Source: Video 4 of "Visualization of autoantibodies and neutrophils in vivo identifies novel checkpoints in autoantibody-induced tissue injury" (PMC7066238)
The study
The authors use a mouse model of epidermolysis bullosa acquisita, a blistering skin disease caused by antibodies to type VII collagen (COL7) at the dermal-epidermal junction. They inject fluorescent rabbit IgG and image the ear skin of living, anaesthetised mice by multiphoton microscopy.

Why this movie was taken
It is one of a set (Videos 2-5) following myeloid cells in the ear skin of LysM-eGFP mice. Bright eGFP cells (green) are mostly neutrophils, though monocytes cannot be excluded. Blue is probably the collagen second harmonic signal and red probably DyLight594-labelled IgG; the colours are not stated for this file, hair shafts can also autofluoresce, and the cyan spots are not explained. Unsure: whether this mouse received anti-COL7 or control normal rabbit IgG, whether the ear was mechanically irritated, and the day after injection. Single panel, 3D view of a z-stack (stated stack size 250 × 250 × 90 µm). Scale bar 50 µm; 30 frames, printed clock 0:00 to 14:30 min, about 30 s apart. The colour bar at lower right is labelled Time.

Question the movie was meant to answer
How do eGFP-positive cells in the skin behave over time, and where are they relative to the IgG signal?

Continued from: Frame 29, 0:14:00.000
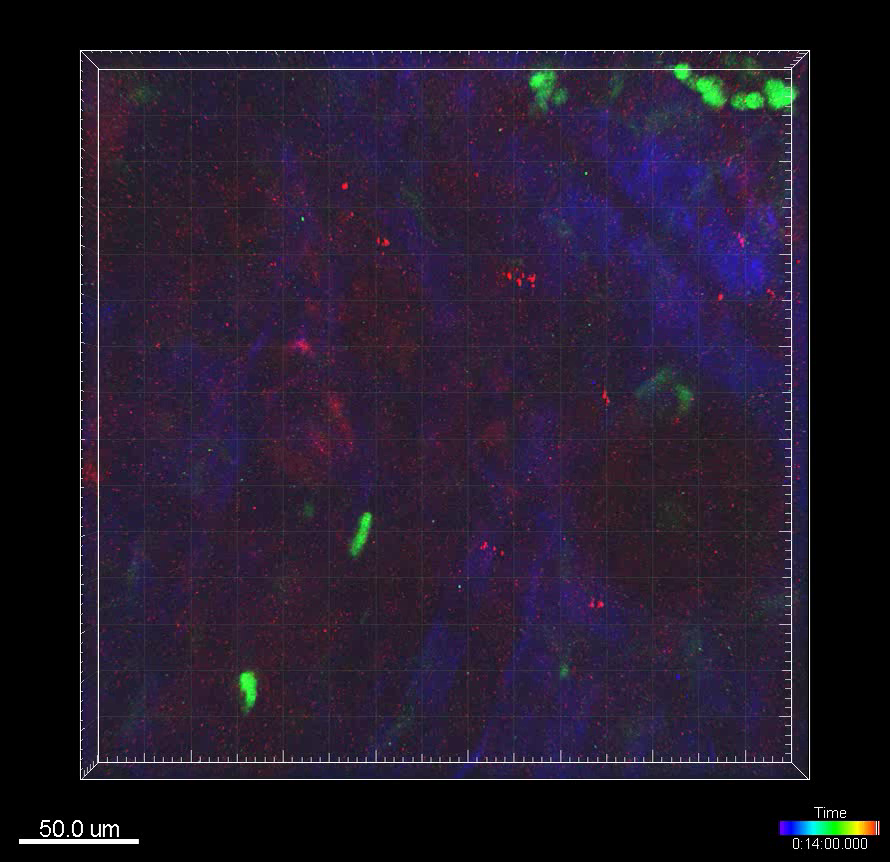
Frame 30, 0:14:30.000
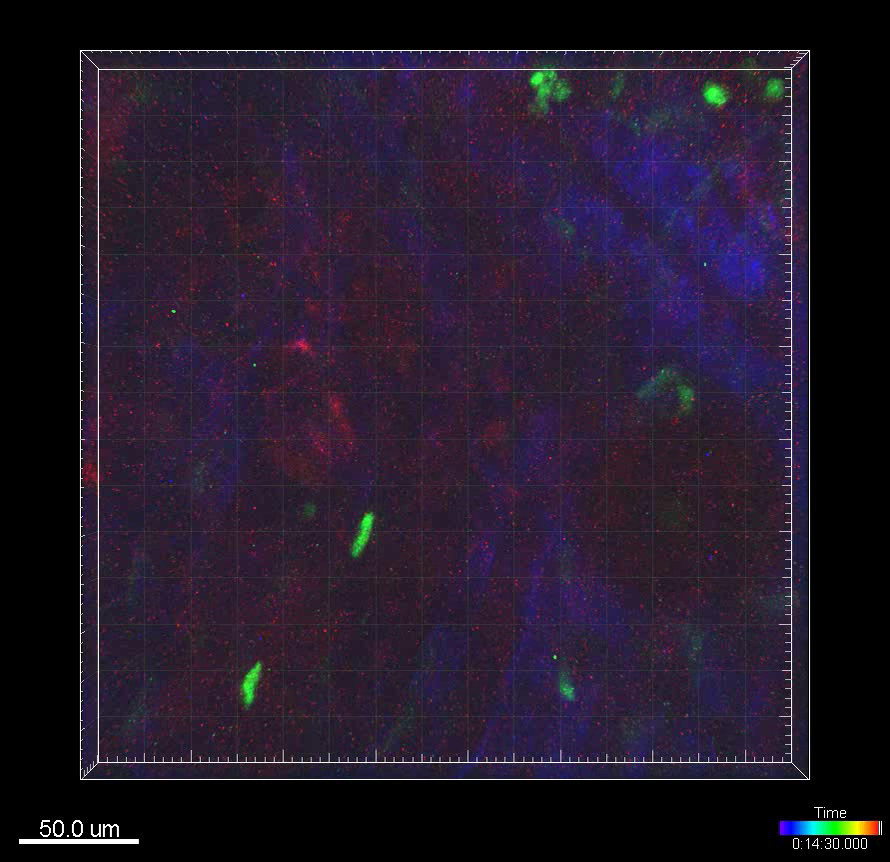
The chain of eGFP-positive cells at the far edge disperses within 30 s, so it was not stable accumulation. What remains are two bodies at the places held since about 10:00 by the compact cell, now rounder and about 10 µm across, and the round cell, now dimmer. The adjacent knot keeps its place and rearranges its lobes. With collagen almost unchanged, leukocytes moving through a venule past a few more persistent cells would fit; a fast cell caught at several depths during one stack could also look beaded.

The central cell halts, shifting about 1 µm and staying an 18 µm rod, so retained shape does not guarantee movement. The previously pausing cell does the reverse, slimming and extending to about 18 µm while one end advances roughly 4 µm, probably another direction test. A faint patch farther along the tissue moves about 8 µm and becomes an elongated cell.

The last IgG-channel spikes disappear, ending a gradual loss seen throughout the movie. Diffuse IgG signal has weakened too, which suggests photobleaching rather than clearance by cells. Over the movie, cells crawl, pause and turn, without evident gathering at IgG.

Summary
LysM-eGFP myeloid cells, mostly neutrophils, move through collagen-rich ear dermis, probably by cycles of actin-driven front protrusion and rear contraction. In the disease model, neutrophils meeting IgG bound to COL7 can release tissue-splitting oxidants and proteases; no splitting is visible here.

At 0:00 the tissue holds three bright, scattered cells. One is soon lost, though brief eGFP bodies recur near its site until 8:30; the other two crawl at about 10-40 µm/min, converge by 4:00, overlap at 5:00 and separate. The long cell turns along an IgG arc while the teardrop cell becomes a rod on the stretch the long cell left. Both fade by 9:00-10:00, when collagen and nearby cells shift together, so cells appearing in that interval need not be newly recruited.

From 11:00 a central cell crawls, then halts at 14:30. Another rounds up by 12:00, then re-extends with little net travel. At the far edge, a lobed cluster and two compact cells persist from about 10:00. Other bodies come and go there after 11:00 while collagen is still, forming a chain at 14:00 that disperses.

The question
The movie answers partly. It shows clearly that eGFP-positive cells are heterogeneous: some crawl fast and directionally (0:00-9:00, 11:00-14:00), some pause and reshape (10:30-14:30), some appear only briefly, and a few persist at one edge. Their relation to IgG is less clear. Cells share the territory of the diffuse IgG signal, and one follows an IgG arc (6:00-7:30), but none visibly stops, gathers or takes up IgG there. From about 7:30 to 10:00 the whole IgG pattern stays fixed while cells and collagen shift, so later overlaps are unreliable; its steady fading fits bleaching. The spikes remain unexplained. Projection hides depth, so contact remains unproven, and without knowing the antibody, ear treatment or day, these behaviours cannot be assigned to disease or control.

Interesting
First, two cells travel in opposite directions along one stretch and both become rods there (3:00-9:00). This could mean confinement in a matrix gap or capillary, with active crawling rather than passive flow. Neutrophils elsewhere follow paths of least resistance through pores and channel-like gaps (PMC9038224). I am fairly confident about the shared route, but not what it is. A vascular dextran or CD31 label, with depth-resolved tracking, would distinguish them.

Second, one cell rounds and re-extends with little displacement, while another halts still rod-shaped (10:30-14:30). Polarity and movement may be separately controlled, as when a cell tests directions or is held by adhesion. Confidence is moderate, because tilting could mimic shortening. Faster imaging with an F-actin reporter and integrin blockade would test this.

Third, transient bodies and a chain come and go beside persistent cells (11:00-14:30) without collagen movement. This might be venule traffic next to a perivascular cluster. Confidence in real cell movement is moderate, but in a vessel low, since autofluorescence in the cluster or one fast cell sampled repeatedly could contribute. Ly6G and vessel labels, spectral imaging and an eGFP-negative control would help.

